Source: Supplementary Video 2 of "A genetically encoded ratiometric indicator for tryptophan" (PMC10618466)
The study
The authors build GRIT, a fluorescent sensor protein for the amino acid tryptophan, and use it to measure tryptophan inside cultured cells and in living zebrafish larvae, whose transparency allows imaging of brain, spinal cord and muscles.

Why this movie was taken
It tests the sensor in whole animals given 5 mM tryptophan in the bath. Left panel: a larva broadly expressing GRIT (labelled GRIT1). Right panel: a larva expressing GRITOL, a control sensor engineered not to respond to tryptophan. Colour is a pseudocolour, most likely the ratio of fluorescence excited at 488 nm to that at 405 nm, as elsewhere in the paper; this ratio rises when GRIT binds tryptophan. No colour key is shown; blue for low and red for high is presumed. The printed clock runs from 0 to 180 min over 37 frames, so about 5 min per frame if evenly spaced. The exact moment of tryptophan addition is not stated. Scale bars are drawn, but their length is not given for this movie.

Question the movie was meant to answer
Does the sensor signal change across the body during tryptophan treatment, where and when, and how does the control sensor compare?

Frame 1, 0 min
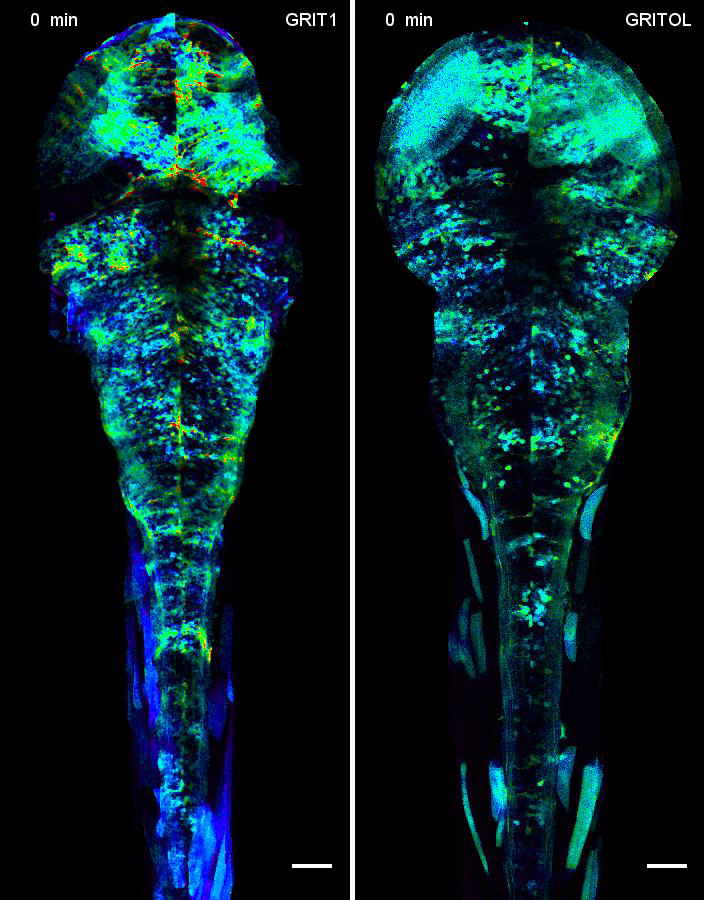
The living system here is the tryptophan supply of two zebrafish larvae, seen from above from the brain down through hindbrain and spinal cord to the flanking trunk muscle. Animals cannot make tryptophan. Cells import it, largely through amino acid transporters such as LAT1, which in other vertebrates also carries it across the blood–brain barrier, and spend it on protein, serotonin and kynurenine. Bath tryptophan must cross skin or gut, spread through the body fluids and enter cells before cytosolic GRIT can bind it. The experiment asks which tissues fill, and how fast.

At the start of the clock, the GRIT larva's tissues already differ. Its elongated muscle fibres report the lowest ratio, most brain and cord cells sit in between, and the highest values lie in thin branching structures at the midbrain–hindbrain boundary and along the midline, possibly glia or vessels, though a weak signal can distort a ratio. In the GRITOL larva, muscle fibres read much like neural cells, so the low muscle ratio with GRIT probably reflects less free tryptophan there, though these are different animals. GRITOL's own patchiness shows that some variation is unrelated to tryptophan. Since the time of addition is unknown, this may not be a strict pre-treatment baseline.

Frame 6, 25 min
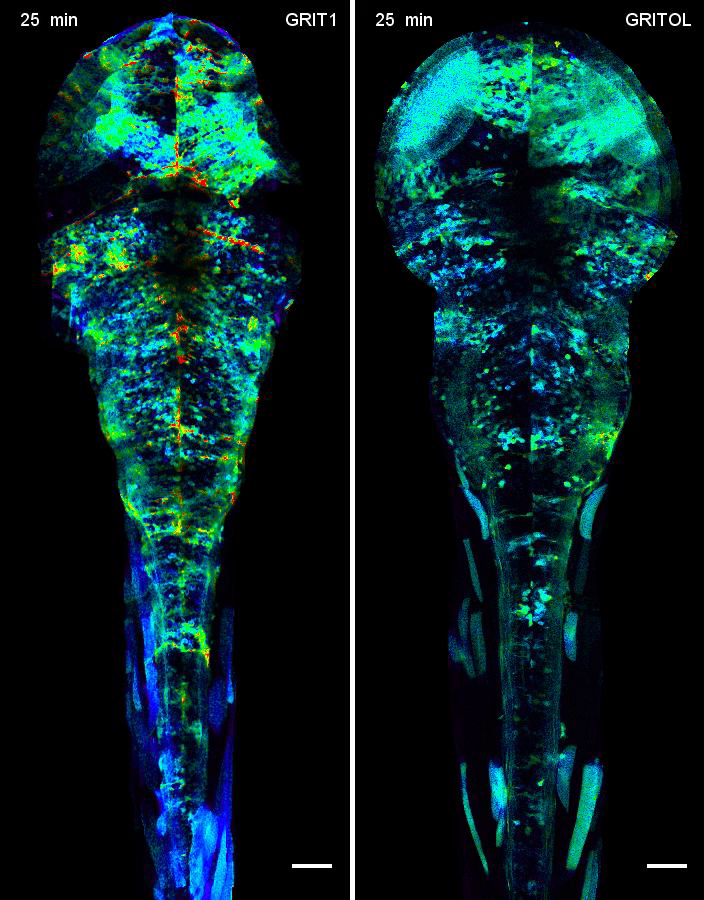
Tryptophan is probably beginning to accumulate inside cells of the hindbrain, spinal cord and trunk muscle, while most midbrain cells have not yet changed. In the GRIT larva the ratio barely moves for the first 10 minutes. From about 15 minutes it climbs along the hindbrain midline, in a thin oblique process and in anterior hindbrain cells on both sides, and by about 20 minutes in other hindbrain cells, the cord and muscle fibres. Muscle is still the lowest tissue, but its gain is close to that of ordinary hindbrain cells. The midbrain–hindbrain boundary started high and gains little.

A protein sensor of this type normally binds within seconds to minutes, so the slow rise more likely reflects delivery: entry into the body, circulation, then carrier-mediated import. The near-simultaneous start in hindbrain, cord and muscle suggests a shared arrival through the body fluids, so the midbrain's delay is probably local, for example slower transport or stronger use. Midline cells may lead because they border ventricles or vessels.

GRITOL stays essentially steady in brain, cord and muscle, which argues against pH drift or bleaching as the cause.

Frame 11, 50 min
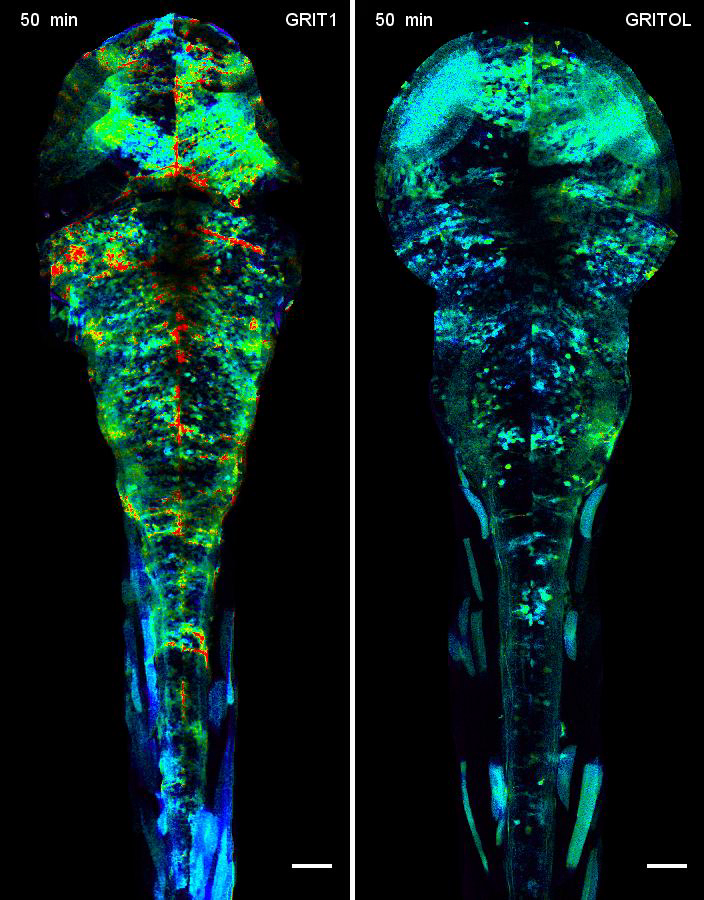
Tryptophan keeps building up in the GRIT larva and now does so in every labelled tissue, so import is outpacing its use in protein, serotonin and kynurenine. The midbrain joins at about 35 minutes, well after the hindbrain, cord and muscle. Anterior hindbrain clusters that already stood out on one side climb steadily, fastest around 30 to 40 minutes, and join the midline and the oblique process near the top of the scale, where further gains would be hidden. Other hindbrain cells and the cord, including a transverse process, rise more modestly.

Trunk muscle fibres continue the rise they began earlier. They remain the lowest tissue, yet those beside the anterior cord gain about as much as midbrain cells in this interval, so bath tryptophan probably reaches muscle readily and its low ratio reflects mainly a low starting level.

The strong clusters lie on one side, but anterior hindbrain cells on the other side also climb, from a lower level. The asymmetry may therefore come mostly from starting level, sampling depth or expression rather than from one-sided delivery. GRITOL remains nearly steady in all these tissues, further supporting a tryptophan-dependent rise.

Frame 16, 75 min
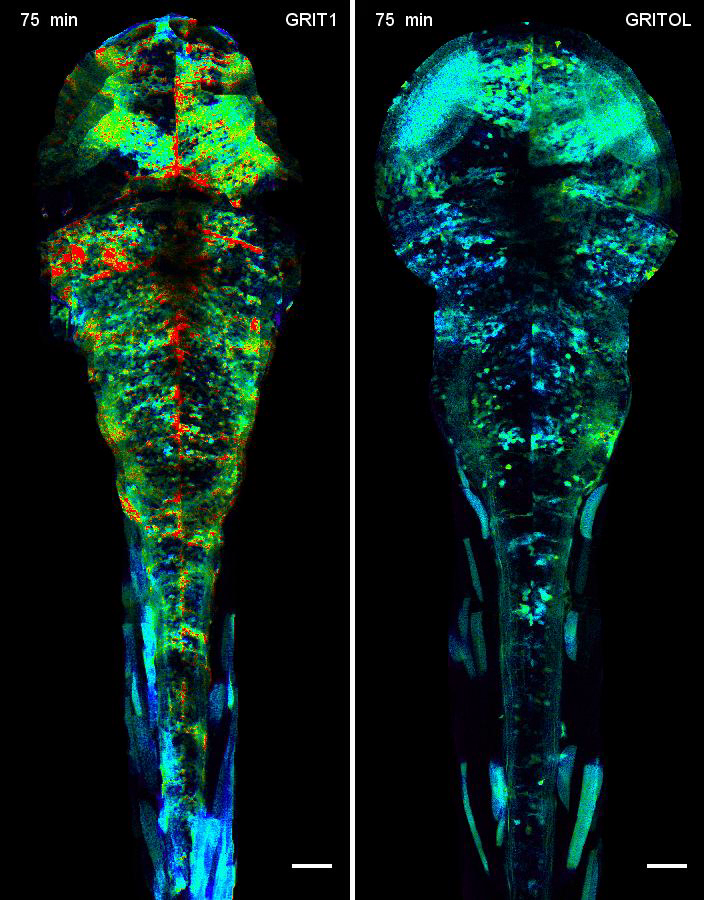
Tryptophan is still accumulating in the GRIT larva, and the gain is now spreading through ordinary brain tissue rather than staying in the early hotspots. Midbrain cells, the late starters, now climb at least as fast as most hindbrain cells, with more of them reaching the upper range on both sides of the midline. The one-sided anterior hindbrain clusters broaden as neighbouring cells join them, and the caudal hindbrain and cord also rise. No sudden step or general plateau appears, which fits sustained import outpacing use. The leading structures can reveal little more, because they already sit near the top of the scale.

Muscle fibres rise again, more clearly beside the anterior cord than in the posterior trunk, but by less than in the previous 25 minutes. They remain lowest and are starting to slow while the midbrain is not, so supply and removal may be approaching balance sooner in muscle, though a ratio is not a linear measure of concentration. The transverse process in the cord becomes less distinct, perhaps because of a small tissue or focus shift, so it is weak evidence for local loss.

GRITOL stays nearly flat in brain, cord and muscle, making a shared pH or optical drift unlikely.

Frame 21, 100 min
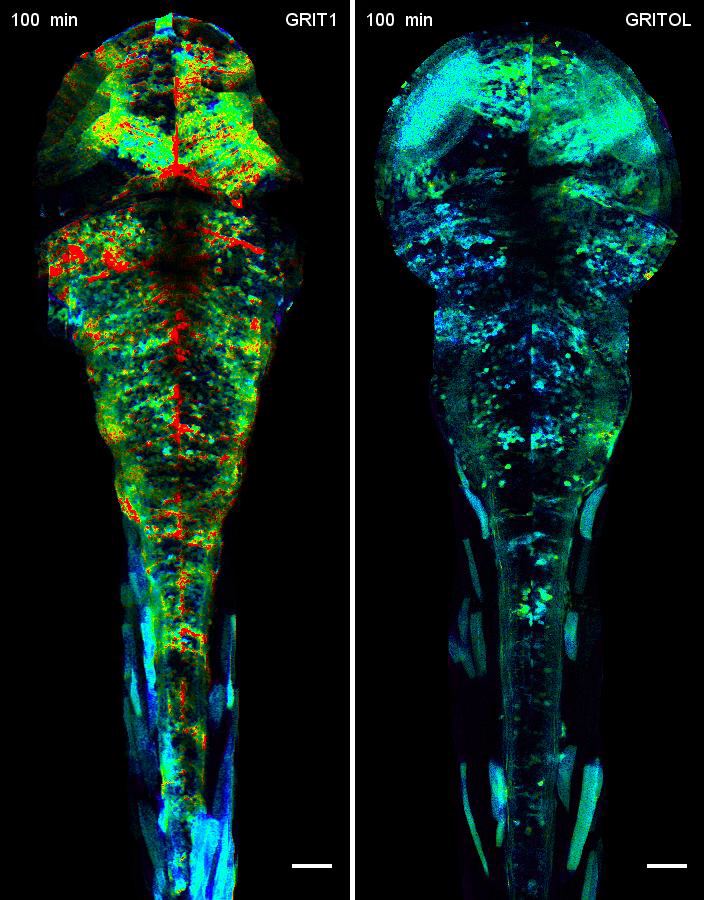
Tryptophan is still rising in the GRIT larva's midbrain and spinal cord about as fast as in the previous 25 minutes, while the hindbrain slows and muscle nearly stops. Midbrain cells on both sides climb steadily, and the midbrain midline and midbrain–hindbrain boundary become more continuously high. The anterior hindbrain clusters and oblique process mostly fill in, with little outward spread, partly because the display cap hides more. Other hindbrain cells gain less than before and keep their mixed levels, so cells probably differ in their transport, metabolism or access to tryptophan. Their slowing is what we would expect if import is nearing balance with export and use, or if GRIT is nearing saturation.

In the cord, midline structures strengthen and the transverse process is distinct again, which supports the earlier suspicion of a tissue or focus shift rather than local loss. Muscle fibres barely gain after about 85 to 90 minutes. They stay lowest, yet they level off while the midbrain is still filling, so their low ratio is not simply a delay.

GRITOL shows no comparable rise in brain, cord or muscle, so the remaining GRIT rise still looks tryptophan-dependent.

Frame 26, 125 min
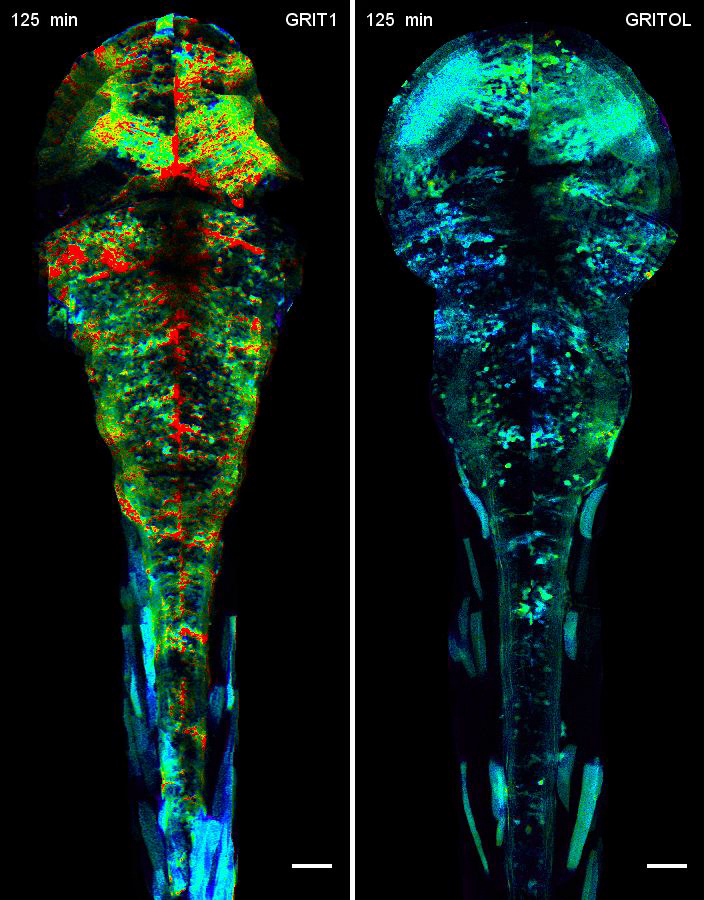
Tryptophan in the GRIT larva's hindbrain, cord and muscle now looks close to a steady state, with the midbrain the main region still gaining. More midbrain cells reach the upper range on both sides of the midline, most clearly on the side with the broader patch of labelled tissue, and more slowly than before. Hindbrain cells largely hold their mixed levels, apart from small gains. Cord cells show no clear net gain, and small changes along their midline could reflect focus.

Because many hindbrain and cord cells level off below the top of the display, the cap alone cannot explain their slowing. Import is probably nearly matched by export, protein synthesis and breakdown there, although sensor saturation at a lower ratio in some cells remains possible. Midbrain cells may simply be later to reach that balance.

Muscle fibres stay lowest and do not change, so slow filling does not explain their low ratio; a different balance of uptake and use, or a different sensor response in muscle, is more plausible. GRITOL shows no rise. Its hindbrain cells read slightly lower than earlier, so a small optical or pH drift may be hiding a little continued gain in the GRIT hindbrain.

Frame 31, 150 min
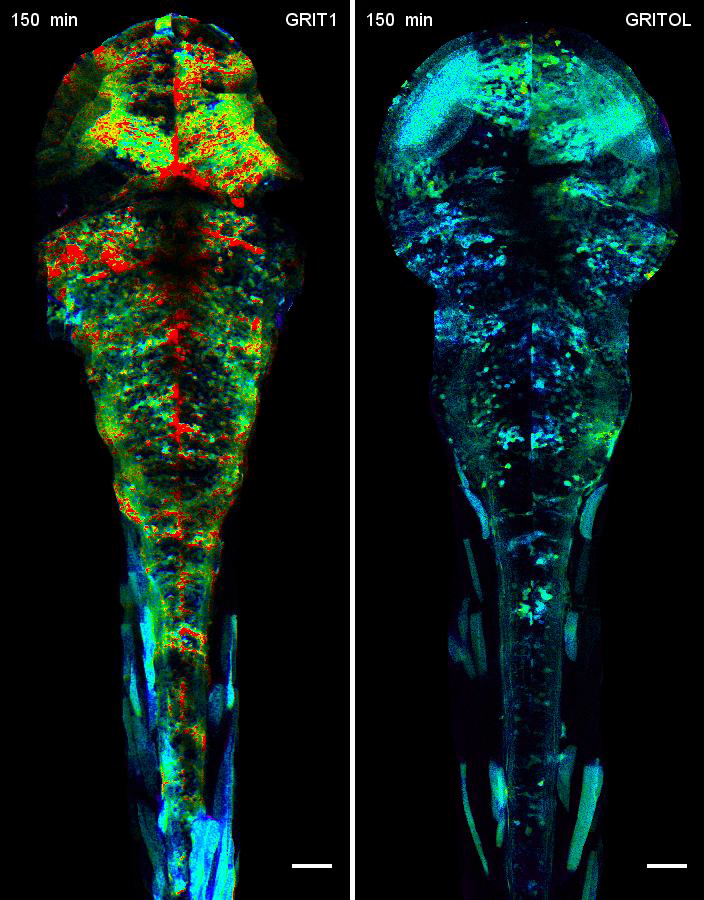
Tryptophan in the GRIT larva's nervous system now appears to be holding nearly steady. The midbrain, the last region still gaining, adds only a small further rise, about a third of its gain in the previous 25 minutes, and is levelling off. This supports the earlier idea that midbrain cells were simply later to reach balance. The hindbrain and cord keep their mixed pattern, and the anterior clusters no longer spread.

A plateau need not mean that transport has stopped. LAT1 itself is an obligatory exchanger in human cells [PMC7589757], so import and export probably continue at nearly equal rates, with protein synthesis and breakdown taking a share. There is no general decline either, so if cells have raised their tryptophan breakdown in response to the load, it has not visibly lowered their pools. GRIT saturation could still hide changes in the highest cells.

Muscle fibres remain lowest without a clear new gain, so their difference from neural tissue looks sustained rather than merely delayed. GRITOL stays flat in muscle, while its hindbrain cells continue a slight downward drift, opposite to the earlier GRIT rise.

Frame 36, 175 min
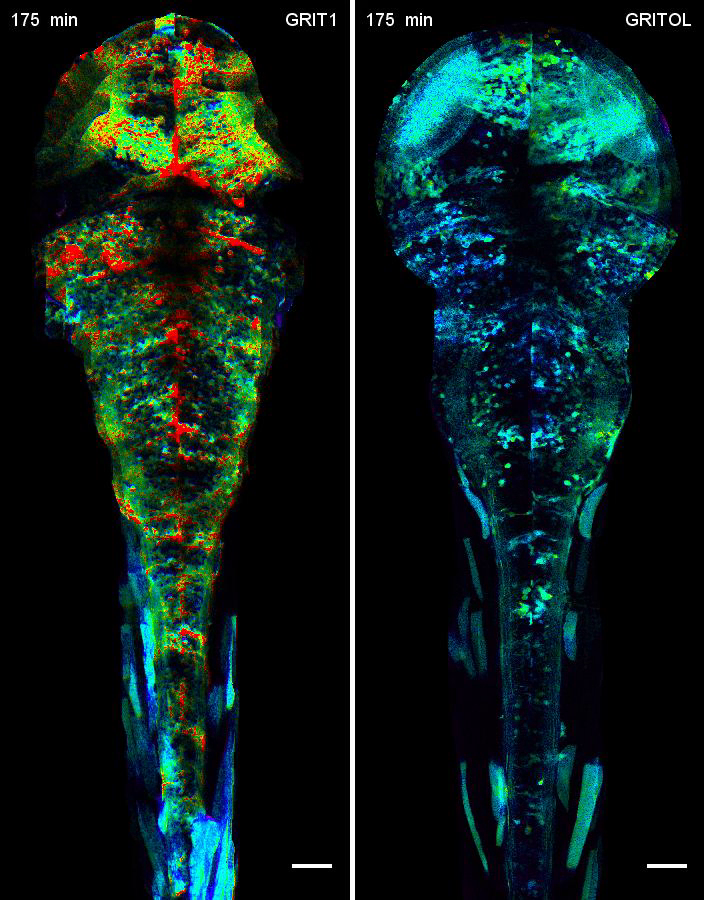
Tryptophan in the GRIT larva's brain and cord stays on its plateau, with no further net rise anywhere and the same ranking of tissues. The midbrain–hindbrain boundary, the midline and the anterior hindbrain clusters stay near the top of the scale, while the remaining hindbrain and cord cells keep their mixed levels. Caudal hindbrain and cord cells look slightly lower than 25 minutes ago. The change is only a little larger than the flicker between time points, and GRITOL hindbrain cells have also drifted down over the last hour, so it is not good evidence that the pools are being drawn down.

The longer the plateau lasts, the more it looks like a balance between supply and removal rather than a pause in filling, although sensor saturation remains possible in the highest cells. Muscle fibres stay lowest without catching up, holding the level they reached long before, which fits a lasting difference in uptake or use. GRITOL shows no rise in brain, cord or muscle.

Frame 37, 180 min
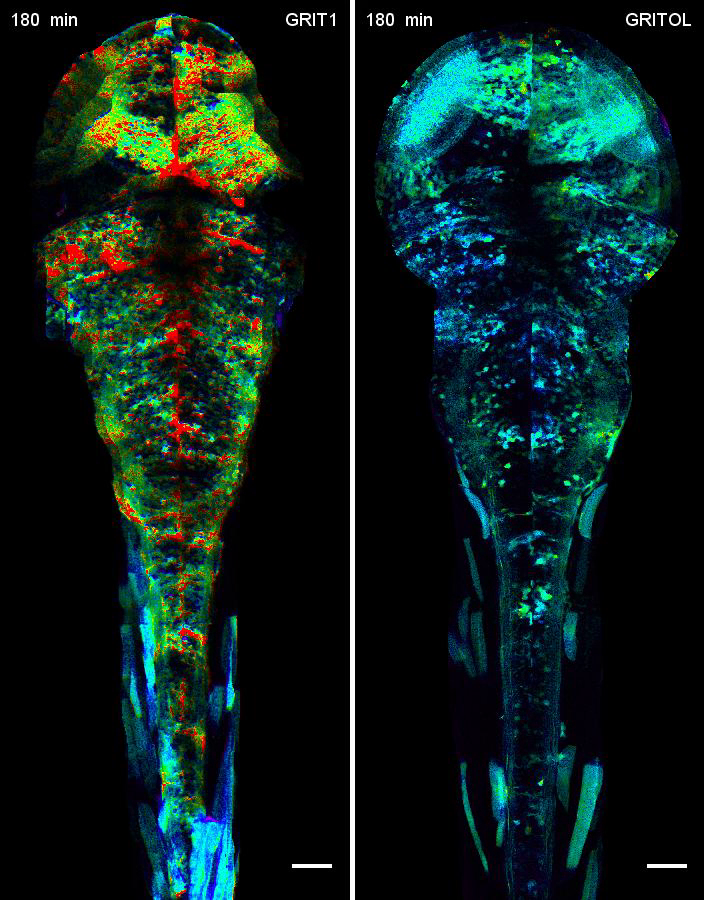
The GRIT larva ends the recording with tryptophan in its brain and cord still on the plateau. Midbrain cells on one side look slightly higher than 5 minutes ago, but this is within the usual flicker and could come from a small focus or tile shift. The hindbrain clusters, midline structures and cord keep their levels, and muscle fibres stay lowest.

Over the three hours, the hindbrain midline and anterior hindbrain cells gained signal first, at about 15 minutes, then other hindbrain cells, cord and muscle at about 20, and the midbrain only from about 35. Supply through the body fluids and membrane transporters probably set that pace, with removal later balancing import. Muscle started lowest, rose on much the same schedule as the hindbrain, and levelled off before the midbrain did. It was therefore not slow to respond, although GRIT's behaviour in muscle was not calibrated here.

GRITOL never rises comparably, and its hindbrain drifts slightly the other way, so the GRIT rise most likely reports tryptophan. With one larva per sensor shown, the regional order needs replication.

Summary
Larvae cannot make tryptophan. Their cells import it through amino acid transporters, spend it on protein, serotonin and kynurenine, and probably export some. In the GRIT larva, the ratio barely changed for about 10 minutes, then rose, probably paced by entry from the bath, circulation and import rather than by sensor binding. The hindbrain midline, a thin oblique process and anterior hindbrain cells led from about 15 minutes. Other hindbrain cells, the cord and muscle followed at about 20 minutes, and the midbrain only from about 35. Hindbrain and most muscle fibres reached half of their rise at about 45–50 minutes, the midbrain at about 75–80. Muscle levelled off first, by about 90 minutes, hindbrain and cord around 100–125, and midbrain by about 150. All then roughly held to 180. This plateau could mean that import matches removal, or that the sensor is saturated.

Muscle fibres stayed lowest throughout, but they started lowest, and their rise was no slower than that of the hindbrain. GRITOL stayed nearly steady.

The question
The movie answers this partly: clearly that the signal changes, less clearly how much and in what order. GRIT rises in brain, cord and muscle between 0 and 50 minutes and further by 100; frames at 150 and 180 show the plateau. GRITOL shows no comparable rise in any of these frames. Its hindbrain cells drift slightly lower, mostly after 100 minutes, the opposite direction. The GRIT rise therefore most likely reports tryptophan rather than pH or optical drift, while a small late decline in the GRIT hindbrain and cord cannot be read as loss of tryptophan. Concentrations, exact delay and regional ranking remain uncertain: addition time and colour key are missing, the display saturates, one larva per sensor is shown, and there is no untreated GRIT larva.

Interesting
1. Hindbrain midline structures and a thin oblique process start high and lead the rise. They could be radial glia or vessel-associated cells that receive tryptophan first. Confidence is low to moderate, since their high start and the display cap exaggerate them. Test with glial and vessel reporters, unsaturated ratios and transporter inhibition.

2. Midbrain cells begin to rise about 15–20 minutes after hindbrain, cord and muscle, and keep gaining after those level off. Hindbrain cells with the same starting ratio still lead them. Slower local delivery, different transporters or stronger early use could explain this. Confidence in the delay is moderate in this larva, low for the cause. The strong one-sided anterior hindbrain clusters are less telling, because cells on the other side rise on a similar schedule from a lower start. Test in several larvae with vessel labels and cell-type markers, and compare GRIT and GRITOL in matched cells.

3. Muscle fibres start much lower than neural cells with GRIT but not with GRITOL, then rise towards the range of GRITOL muscle. Resting muscle may hold less free tryptophan, perhaps because of heavy protein synthesis. Confidence is moderate. Calibrate GRIT in muscle, measure tissue tryptophan by mass spectrometry, and block translation.

